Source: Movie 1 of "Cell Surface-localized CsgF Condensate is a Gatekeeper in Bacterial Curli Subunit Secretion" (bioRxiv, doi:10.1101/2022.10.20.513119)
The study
The authors work on curli, amyloid fibres that E. coli builds on its outer surface. CsgF is an accessory protein needed for proper curli assembly. They purify CsgF and altered versions of it, test how they behave in solution, and test how they work in curli assembly on cells.

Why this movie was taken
It is part of the basic description of purified wild-type CsgF in vitro. There are no cells in the movie. It is a single grey-scale transmitted-light view, with no fluorescent colour shown. Protein for imaging was generally diluted from an acidic stock into buffer (usually 25 mM potassium phosphate, pH 7.5) in a passivated glass-bottom well at room temperature. The exact concentration, buffer and time since dilution are not stated for this movie. The printed clock runs from 1 s to 561 s. Scale bar 10 µm.

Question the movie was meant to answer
What form does purified CsgF take in solution, and how, if at all, does what is seen change over several minutes?

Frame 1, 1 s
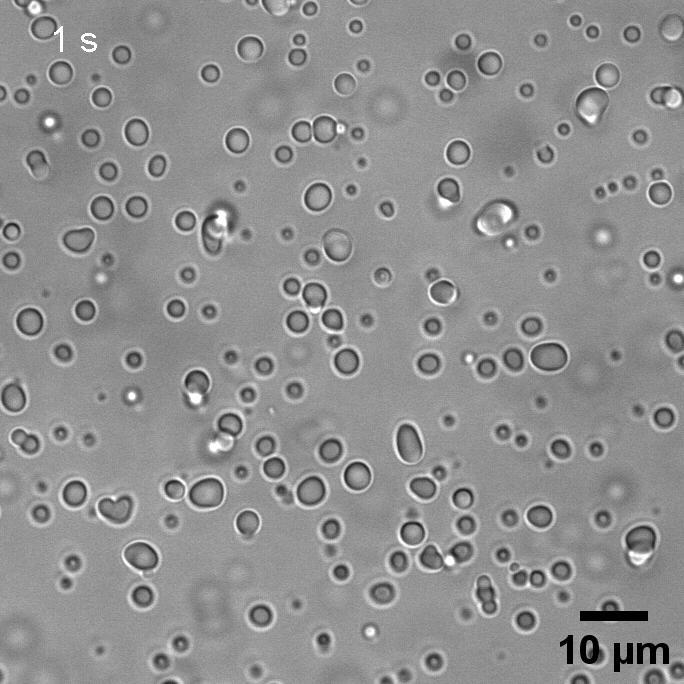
CsgF, normally secreted to the outer surface of E. coli, sits here alone in buffer, and it has separated into a protein-rich phase scattered through a dilute one. On cells, other work shows that CsgF's N-terminal segment docks in the CsgG secretion pore, while the protein bridges the pore to the nucleator CsgB (PMC7304575), which templates CsgA into curli fibres. With no pore, partner or membrane present, anything assembled here must come from CsgF's own self-association, probably through many weak contacts favoured when the acidic stock is brought near neutral pH.

The protein has gathered into many smooth, mostly round bodies about 1–5 µm across, visible because dense protein refracts light more than the buffer. Roundness suggests that surface tension shapes a liquid, and no fibres or branched aggregates are evident. A heart-shaped body with a cleft, and several ovals and joined pairs, look like droplets caught partway through merging, though sticking to glass or partial gelling could also produce them. Bright, blurred bodies, some overlapping sharp ones, are probably droplets at other heights, either sinking toward the glass or resting on droplets below.

The coming minutes test this: liquid droplets should fuse and round up, whereas gels or solids should touch and keep their shapes.

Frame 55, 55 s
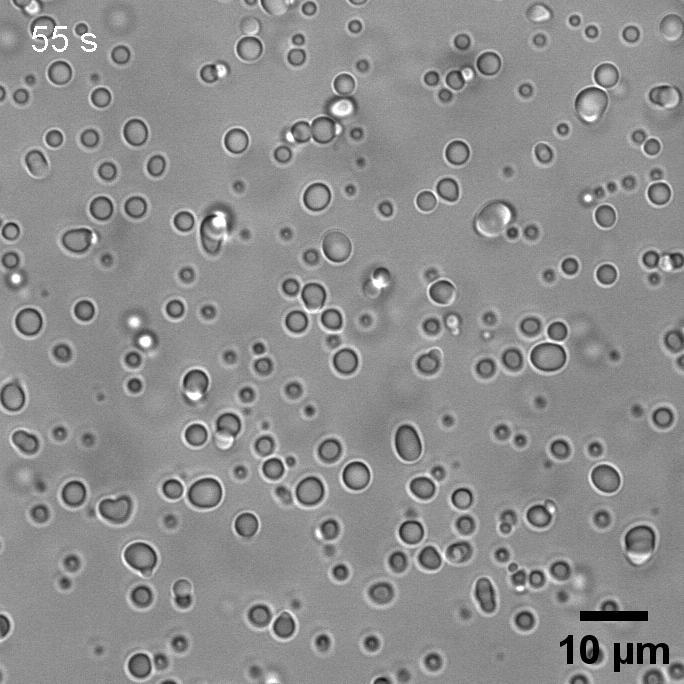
CsgF's condensed phase behaves like a viscous liquid: droplets that touch can merge, and surface tension then slowly pulls them toward roundness. At the left edge a two-lobed pair has become a smooth bean, a short chain at lower right has become one oval, and the heart-shaped body's cleft has grown shallower. This favours liquid over rigid gel, with protein able to rearrange inside each droplet. Outlines smooth over tens of seconds in bodies a few micrometres across, but none of these has finished rounding, suggesting high viscosity, low surface tension, or drag from the glass. Several ovals have barely changed and some neighbours stay separate, so adhesion or partial gelling remains possible.

Droplets also keep arriving from above, supporting the earlier sinking idea: bright, blurred bodies become sharp beside settled ones, then stay put, probably lightly stuck to the glass. The crowding here therefore comes largely from sedimentation, and does not show that new droplets are nucleating.

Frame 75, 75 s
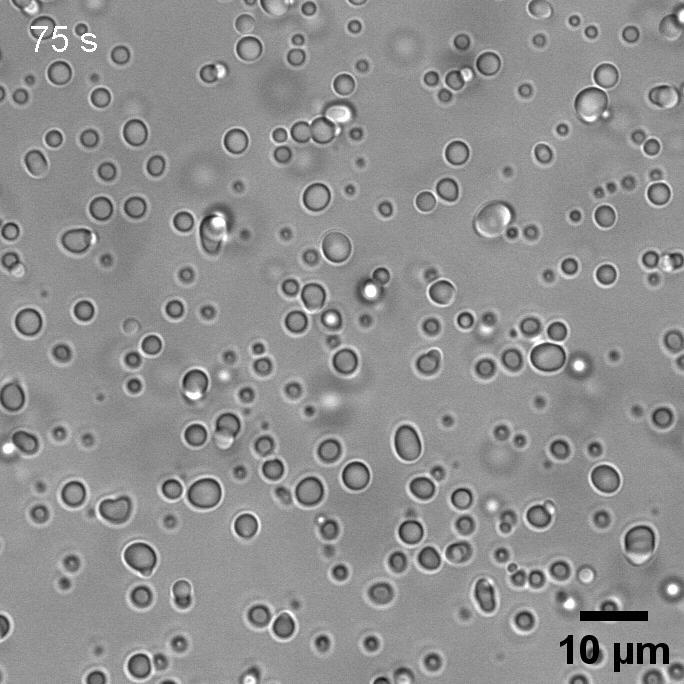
CsgF's condensed phase keeps raining onto the glass while droplets already there rearrange slowly. Several bodies that were bright and blurred have become sharp, dark-rimmed discs within about 5–15 s; they drift while suspended and stop once down, supporting the sinking and sticking idea. One newcomer sits over a settled droplet in the central cluster, with no clear fusion yet.

Contact and fusion are separable steps. The bean at the left edge is plumper and the heart-shaped body's cleft is shallower still, so protein flows where a bridge already exists. Toward the lower left, a stacked pair shortens slightly but still shows a dark inner edge, so it is at most beginning to join. The touching pair near the top and the central cluster keep their boundaries. Fusion is probably delayed by the thin buffer layer between droplets, by surface charge or by a stiffened skin, while glass adhesion may hold odd shapes in place. Variation between droplets still leaves partial gelling possible. No fibres appear, so over this interval CsgF stays droplet-like.

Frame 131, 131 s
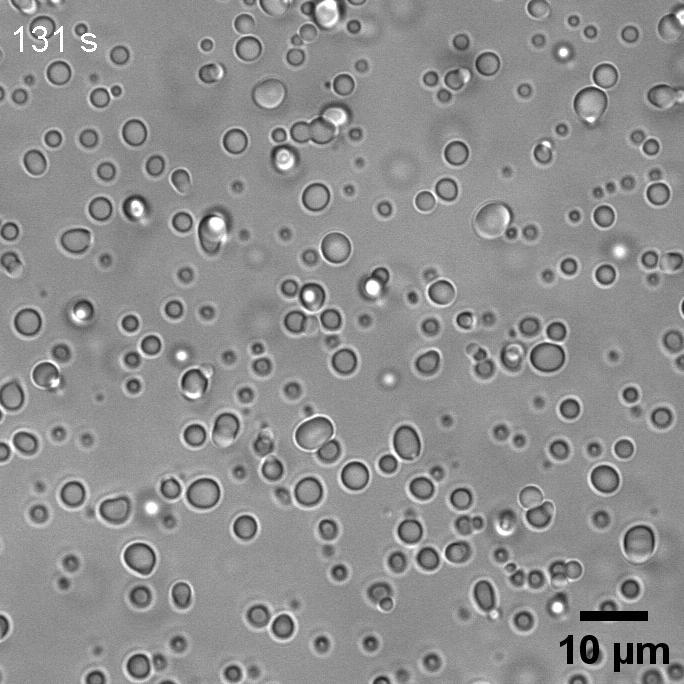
CsgF droplets are still relaxing slowly while larger ones settle among them, and coarsening comes from contact and merging. The heart-shaped body's cleft keeps flattening steadily; the stacked pair toward the lower left lost its inner edge by about 95 s and is now a smooth egg, and a pointed droplet nearby has lost most of its tip. Protein is therefore still rearranging inside these bodies, which weakens the case for full gelling.

A roughly 5 µm droplet that settled below centre by 94 s already looked elongated while suspended, so glass adhesion alone probably does not explain the ovals; it may have merged on the way down. It then touched a smaller neighbour for over 35 s without fusing, and the older pair near the top also keeps its notch. The barrier to opening a bridge thus still looks slower than smoothing for some contacts.

Isolated settled droplets keep their size, giving no visible sign of growth from dissolved CsgF or of ripening. No fibres appear.

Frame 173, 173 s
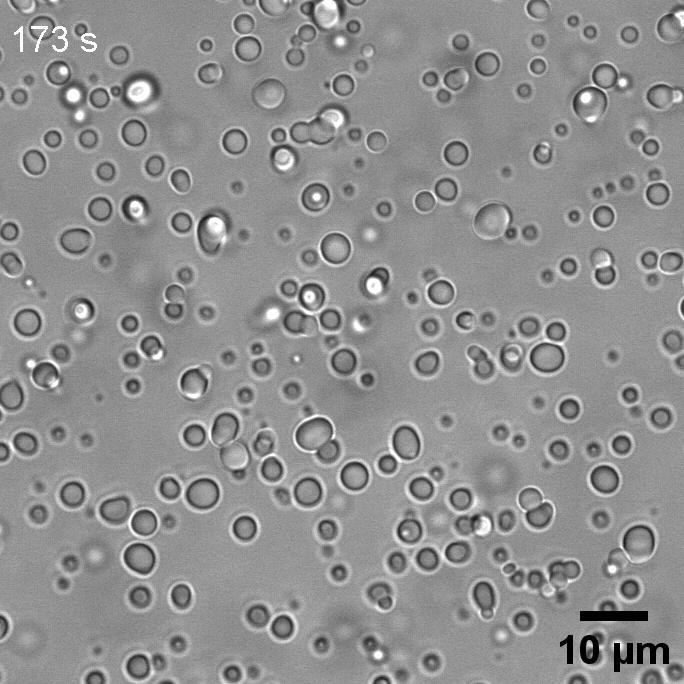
CsgF droplets keep settling, now often onto or against droplets already on the glass, so contacts form faster than they resolve. Newcomers came down beside the flattened heart at lower left, against an oval left of centre, and over a small droplet further left; each still shows a boundary, for roughly 20 s in the earlier cases. A small bright one also perches on a settled droplet near the upper centre.

Where merging has begun, protein keeps flowing: the touching pair near the top has lost its internal boundary after well over two minutes in contact, the pointed droplet at upper left is now a smooth oval, and a notched body at lower right has become a bean. The unequal pair below centre remains two-lobed after about 80 s, though its contact has broadened. Such delays strengthen the view that film drainage or a surface barrier limits some fusions, though ageing remains possible.

Several bright bodies overlapping sharp ones have held position throughout, so they are probably resting on top of settled droplets. Isolated droplets keep their size, and no fibres are visible.

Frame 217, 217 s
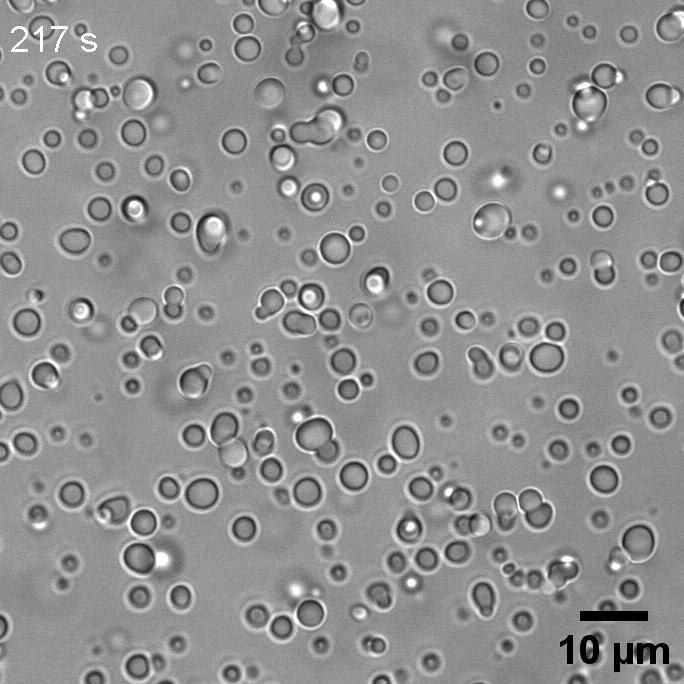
CsgF droplets that had stayed in contact without merging are now joining, so the barrier to fusion delays coalescence and does not block it. The joined pair near the top, whose boundary had already gone, is a smooth dumbbell with a widening neck, and a pair in the central cluster is now one waisted body. At right of centre, two touching lobes share a continuous outline, while small buds at lower right are being absorbed. These long waits followed by flow fit slow film drainage or rare rupture of a surface barrier, and argue against general hardening.

The unequal pair below centre still looks two-lobed after about 120 s, but the bright rim between its lobes has gone and its notch is shallower, so a bridge is probably open and slow flow keeps the two lobes. The stacked pair to its left still has a sharp edge, so ageing of some surfaces remains possible. Several new droplets landed, some against neighbours, adding contacts. The large bright body at upper left sharpened within about 7 s, so that one was still sinking. Isolated droplets keep their size, and no fibres appear.

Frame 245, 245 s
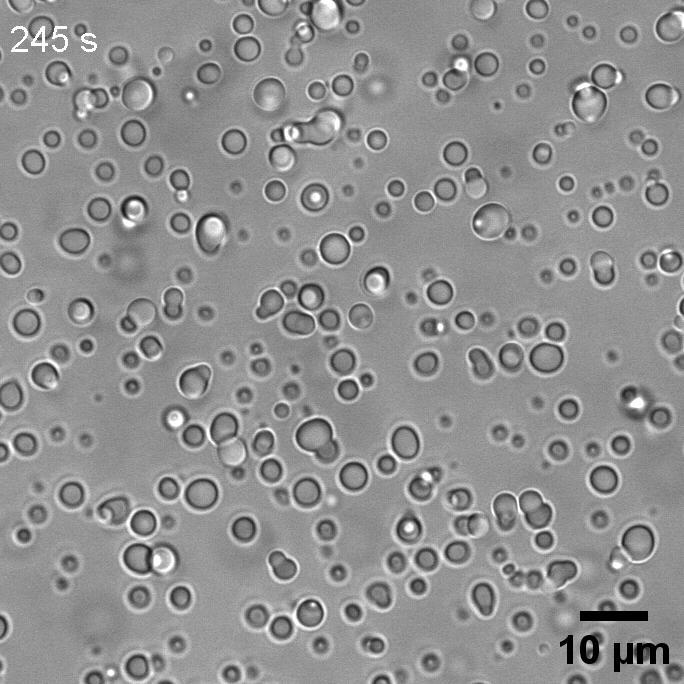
CsgF droplets keep coalescing, and some now reach the glass already paired. Below and left of centre, a suspended bright body resolves into two touching droplets by about 231 s, turns as it sinks, and comes to rest as a waisted doublet by 245 s. This directly supports the earlier guess that droplets can meet before landing, so odd shapes need not come from sticking to glass.

On the glass, more delayed contacts have opened: the stacked pairs left of centre and at upper right are now dumbbells with continuous outlines, and the lobed body at lower right has become smoother. Protein evidently still flows after minutes, as expected for a viscous liquid. The unequal pair below centre is still two-lobed after about 150 s, but its notch keeps filling, so slow flow rather than a closed contact probably limits it now. The stacked pair to its left keeps its inner edge, so the wait before fusion is probably set by each contact, through film drainage or surface state. Selective ageing is not excluded.

Isolated droplets keep their size, and no fibres appear.

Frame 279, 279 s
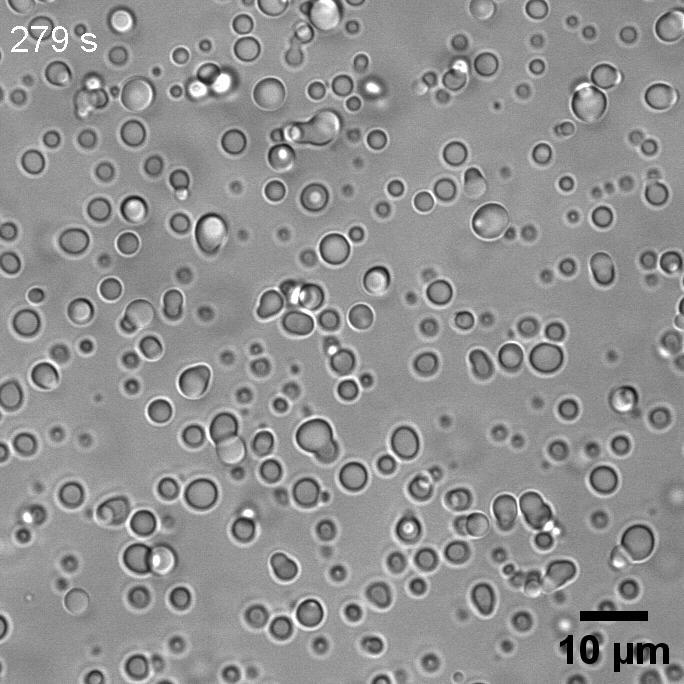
CsgF's condensed phase is still liquid more than four minutes into the recording: once a bridge has opened, surface tension draws joined droplets toward one body over tens of seconds to minutes. The doublet that landed already paired is now a bean, its aspect ratio falling from about 1.55 to 1.39. The dumbbells left of centre and at upper right have nearly lost their waists, and the two-lobed body at lower right has become a smooth oval. A stacked pair right of the upper centre now shares a teardrop outline. The unequal pair below centre keeps filling its notch, while the stacked pair to its left still has an inner edge.

Fusion also works vertically: the small droplet perched near the upper centre fades into the droplet beneath, so it is probably being absorbed from above.

Sedimentation continues to make contacts, but closeness alone does not commit droplets to fuse. Two suspended droplets passed each other at upper left and landed separately by about 262 and 273 s. Two more came down against a settled droplet near the top by about 269 s, forming a trio with clear boundaries. No fibres appear.

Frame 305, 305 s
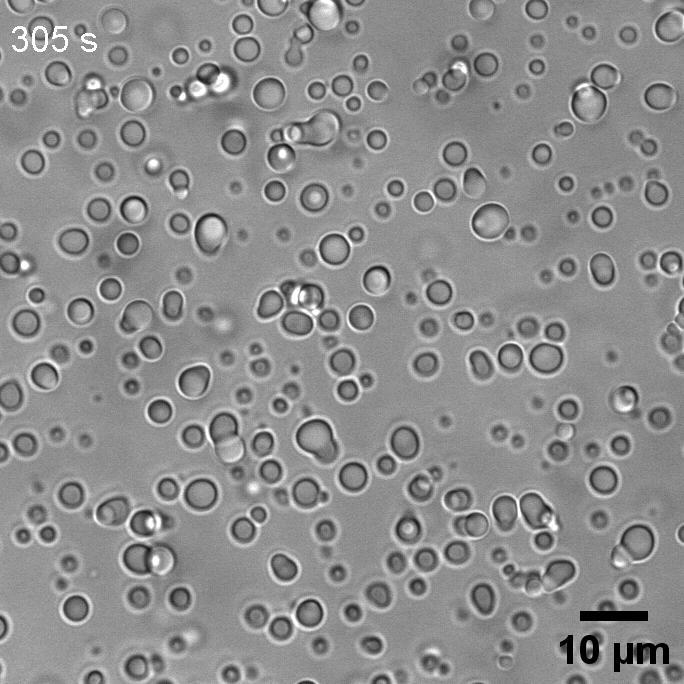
CsgF's unequal pair below centre has flowed into a continuous pear. Its notch has been filling gradually for more than a minute and a half, with no sudden opening in this interval, so its long two-lobed life reflects slow flow through an open bridge more than an unopened contact. This argues against an irreversibly hardened surface. The stacked pair to its left still shows its inner edge, so waits differ between contacts.

Elsewhere surface tension keeps smoothing joined droplets: the landed doublet is now an oval, and a bud on the large droplet left of centre is nearly absorbed. The long-necked body at upper centre barely changes, as expected if larger bodies relax more slowly, though glass adhesion could add drag.

Droplets still arrive from above, including one beside the upper-centre group by about 288 s. Those on the glass since the start now have edges about a fifth fainter and slightly wider outlines, while newcomers of the same size look crisp. A focus change would affect both, so settled droplets are probably flattening as they wet the glass, as low-tension condensates often do (PMC10586374). No fibres appear.

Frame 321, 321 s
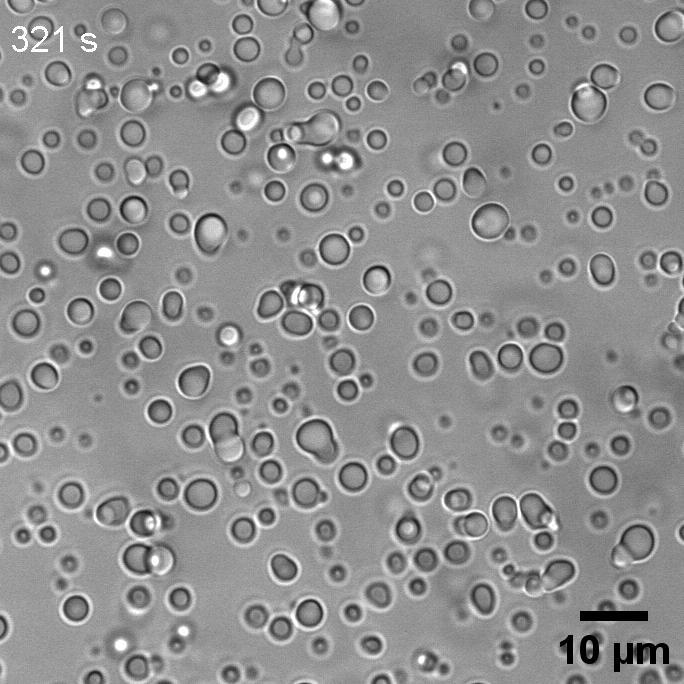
CsgF droplets are mostly settling over this interval, while those already on the glass relax very little. One suspended body at upper left tumbles, shows a two-lobed silhouette near 317 s, then resolves into an oval beside a smaller disc that had already settled; the oval was probably a joined pair before it came down, and it does not merge with the disc it reaches. Two bright droplets near the upper centre also draw together as they descend. Repeated meetings in suspension show that sedimentation gathers the condensed phase as well as depositing it.

Contact still does not commit droplets to fuse. A newcomer to the right of centre settles into a row of three and remains a separate disc, and the stacked pair left of the pear keeps its inner edge. The pear itself smooths only slightly.

One small droplet just landed left of the lower centre rolls about 1 µm around its larger neighbour within a few seconds and then stays, so adhesion is probably weak at first. Isolated droplets keep their size, and no fibres appear.

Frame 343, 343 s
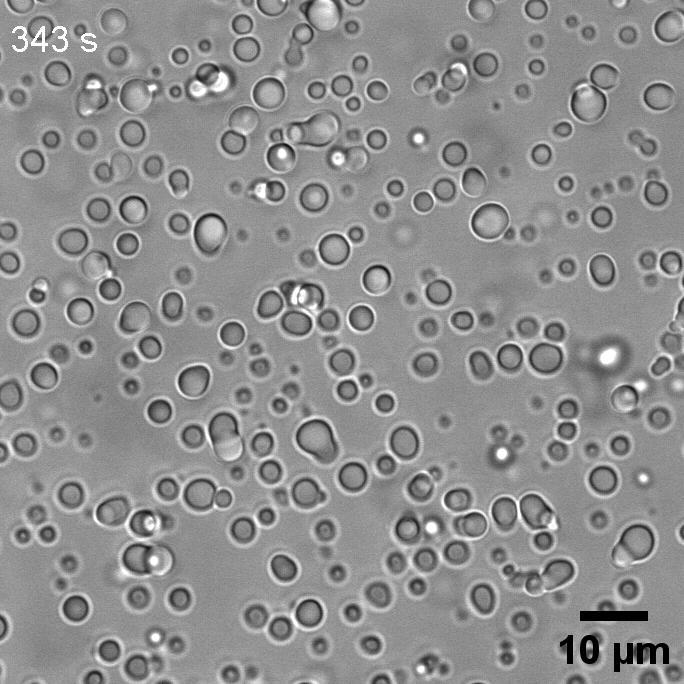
CsgF droplets can come close, apparently touch, and part again, so an encounter in suspension or at the glass need not hold. At upper left, the oval that had come to lie beside a settled disc brightens again as it lifts at about 325 s, drifts about 2 µm away and reaches the neighbour on its other side by about 331 s. A suspended droplet hovering over the edge of an oval right of lower centre also moves off and lands alone by about 339 s. Until a bridge opens, a buffer film or weak surface repulsion probably keeps such droplets separable.

The two bright droplets that drew together near the upper centre remain distinct. In contrast, a body tumbling at the right edge lands as a waisted doublet, so some unions do form before landing. The stacked pair left of the pear now has a smoother side outline, suggesting that its bridge is opening, though inner shading remains. The pear barely changes, and no fibres appear.

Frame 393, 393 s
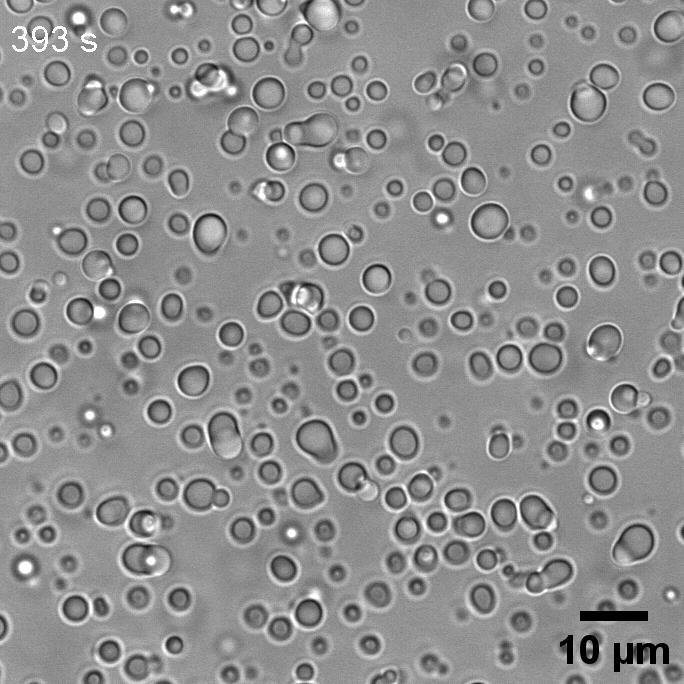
The stacked contact left of the pear has flowed into one smooth capsule, leaving only faint inner shading, so CsgF still moves between droplets more than six minutes into the recording. Its side notch fills gradually through this interval rather than opening suddenly. The overlapping pair at lower left likewise draws into a capsule outline, though a bright body above masks its interior. Both further weaken irreversible hardening and fit a slow fluid behind slow film drainage.

Surface tension then reshapes what has joined, and small bodies go first. The doublet that landed at the right edge shortens from an aspect ratio of about 1.44 to 1.22 in some 50 s, while the much larger pear is only slightly blunter. The long-necked body at upper centre now has a thicker neck. The droplet once perched near the upper centre has blended almost completely into the one below, so stacked droplets merge downward too.

Settling continues: a roughly 5 µm droplet lands by 351 s with a small companion at its edge, and mostly smaller ones follow. No fibres appear.

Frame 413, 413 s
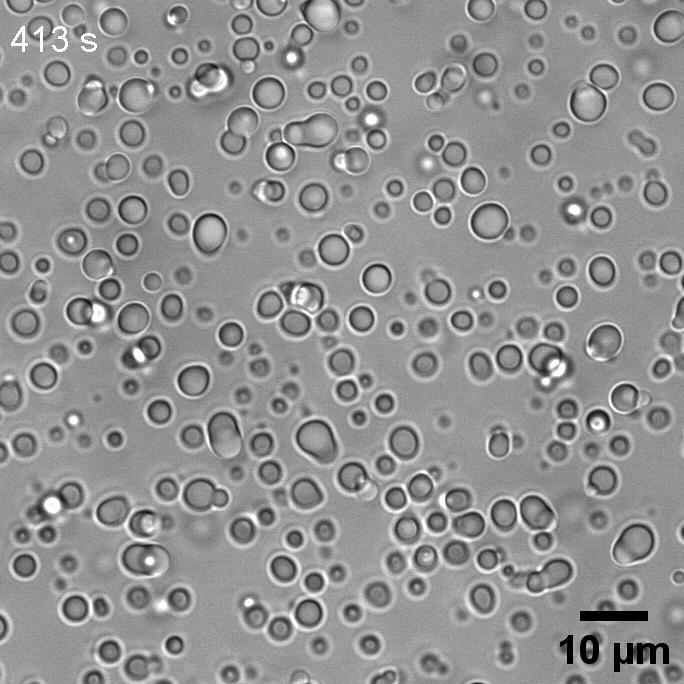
CsgF's condensed phase mostly keeps raining down, while bodies on the glass barely relax in these 20 s. Many arrivals are small single droplets, several of which sharpen into discs within 3–7 s. Larger, irregular bodies also come down: one over the biggest droplet in the row right of centre, one beside a small droplet left of centre, and one at far lower left. Their mixed bright and dark parts suggest clusters of several droplets still partly above the glass, probably gathered while sinking. None visibly merges with what it reaches, as expected if each new contact must first wait for its bridge.

A droplet also settles beside the upper-right pair and stays separate. A small doublet near the right edge has a fuller waist, so some flow may be continuing.

The two late capsules keep smooth, unnotched sides, while the inner edge in the lower-left one and the shading in the other fade a little further. This fits true unions still levelling in height, more than droplets merely overlapping. No fibres appear.

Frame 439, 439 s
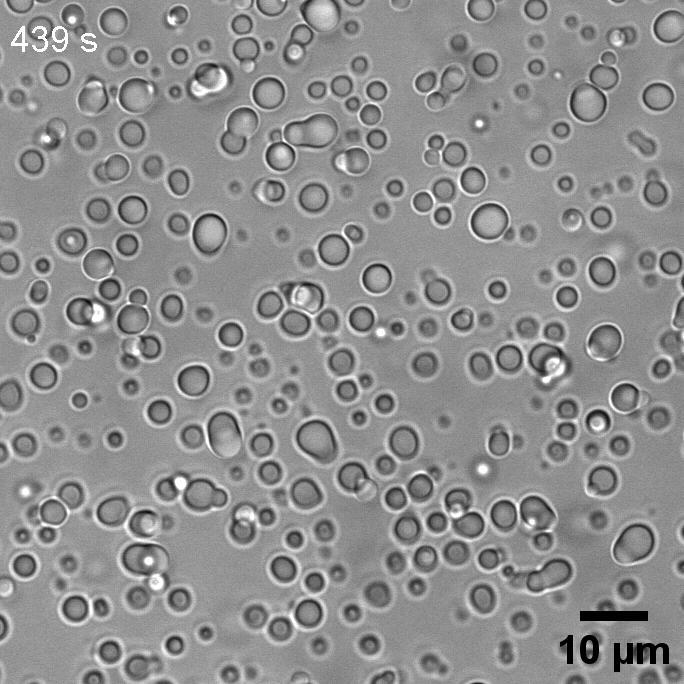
CsgF droplets arriving at the glass now often roam over settled neighbours before coming to rest. Either capillary adhesion between droplets is weak until a bridge opens, or some pass above their neighbours without touching. One bright body reaches a disc below and left of centre at about 417 s, shifts around it and briefly leaves it, then settles overlapping its upper edge from about 430 s without merging. Another moves across the large budded droplet to its left and back into the gap beside it. A small droplet left of centre drifts about 3 µm to rest against a larger neighbour. Thermal motion or slow flow probably drives these excursions, with a buffer film acting as lubricant.

Older unions still progress. The large two-lobed body at lower right has largely lost its inner edge, and the small doublet near the right edge is almost round, its aspect ratio now about 1.1. The inner edge of the lower-left capsule is fainter too, as expected for a true union, while the other capsule keeps some shading. No fibres appear.

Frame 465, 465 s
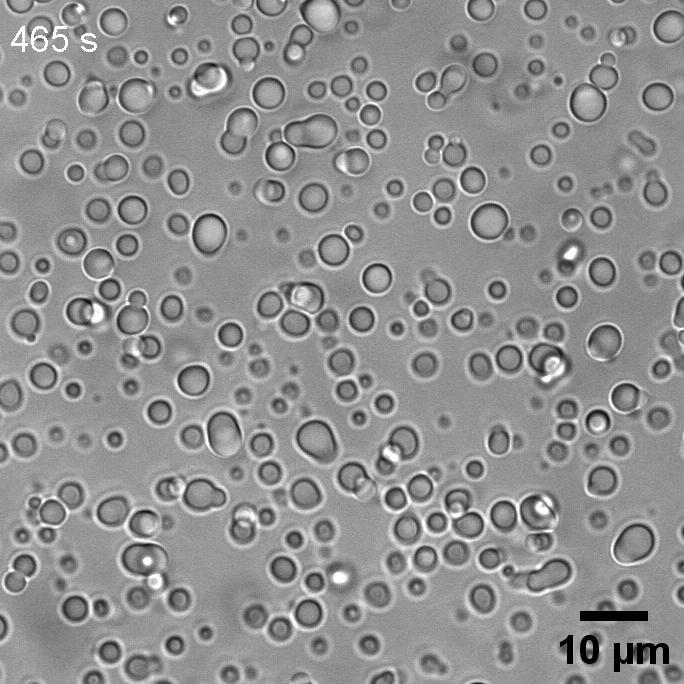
CsgF droplets still deliver new material to the glass mainly by sinking and wandering. One bright small body, itself slightly elongated, skirts a settled disc right of centre and drifts about 6–7 µm to hover over a smaller one, still out of focus at 465 s. Another slips off the large droplet at lower right by about 448 s and then overlaps its small neighbour, while a second newcomer takes a place on that large droplet from about 455 s. A third lodges between an oval and a small disc below centre without visibly merging. Wandering of this kind shows how far a droplet can travel before any contact becomes permanent.

Older unions keep flowing. The budded droplet at left now shares a continuous outline with its bud, and the two-lobed body at lower right is a smoother peanut. This supports liquid CsgF beyond seven and a half minutes, although the pear and long-necked body barely change.

One small settled disc at left shifts almost 2 µm, so attachment remains weak for some. No fibres appear.

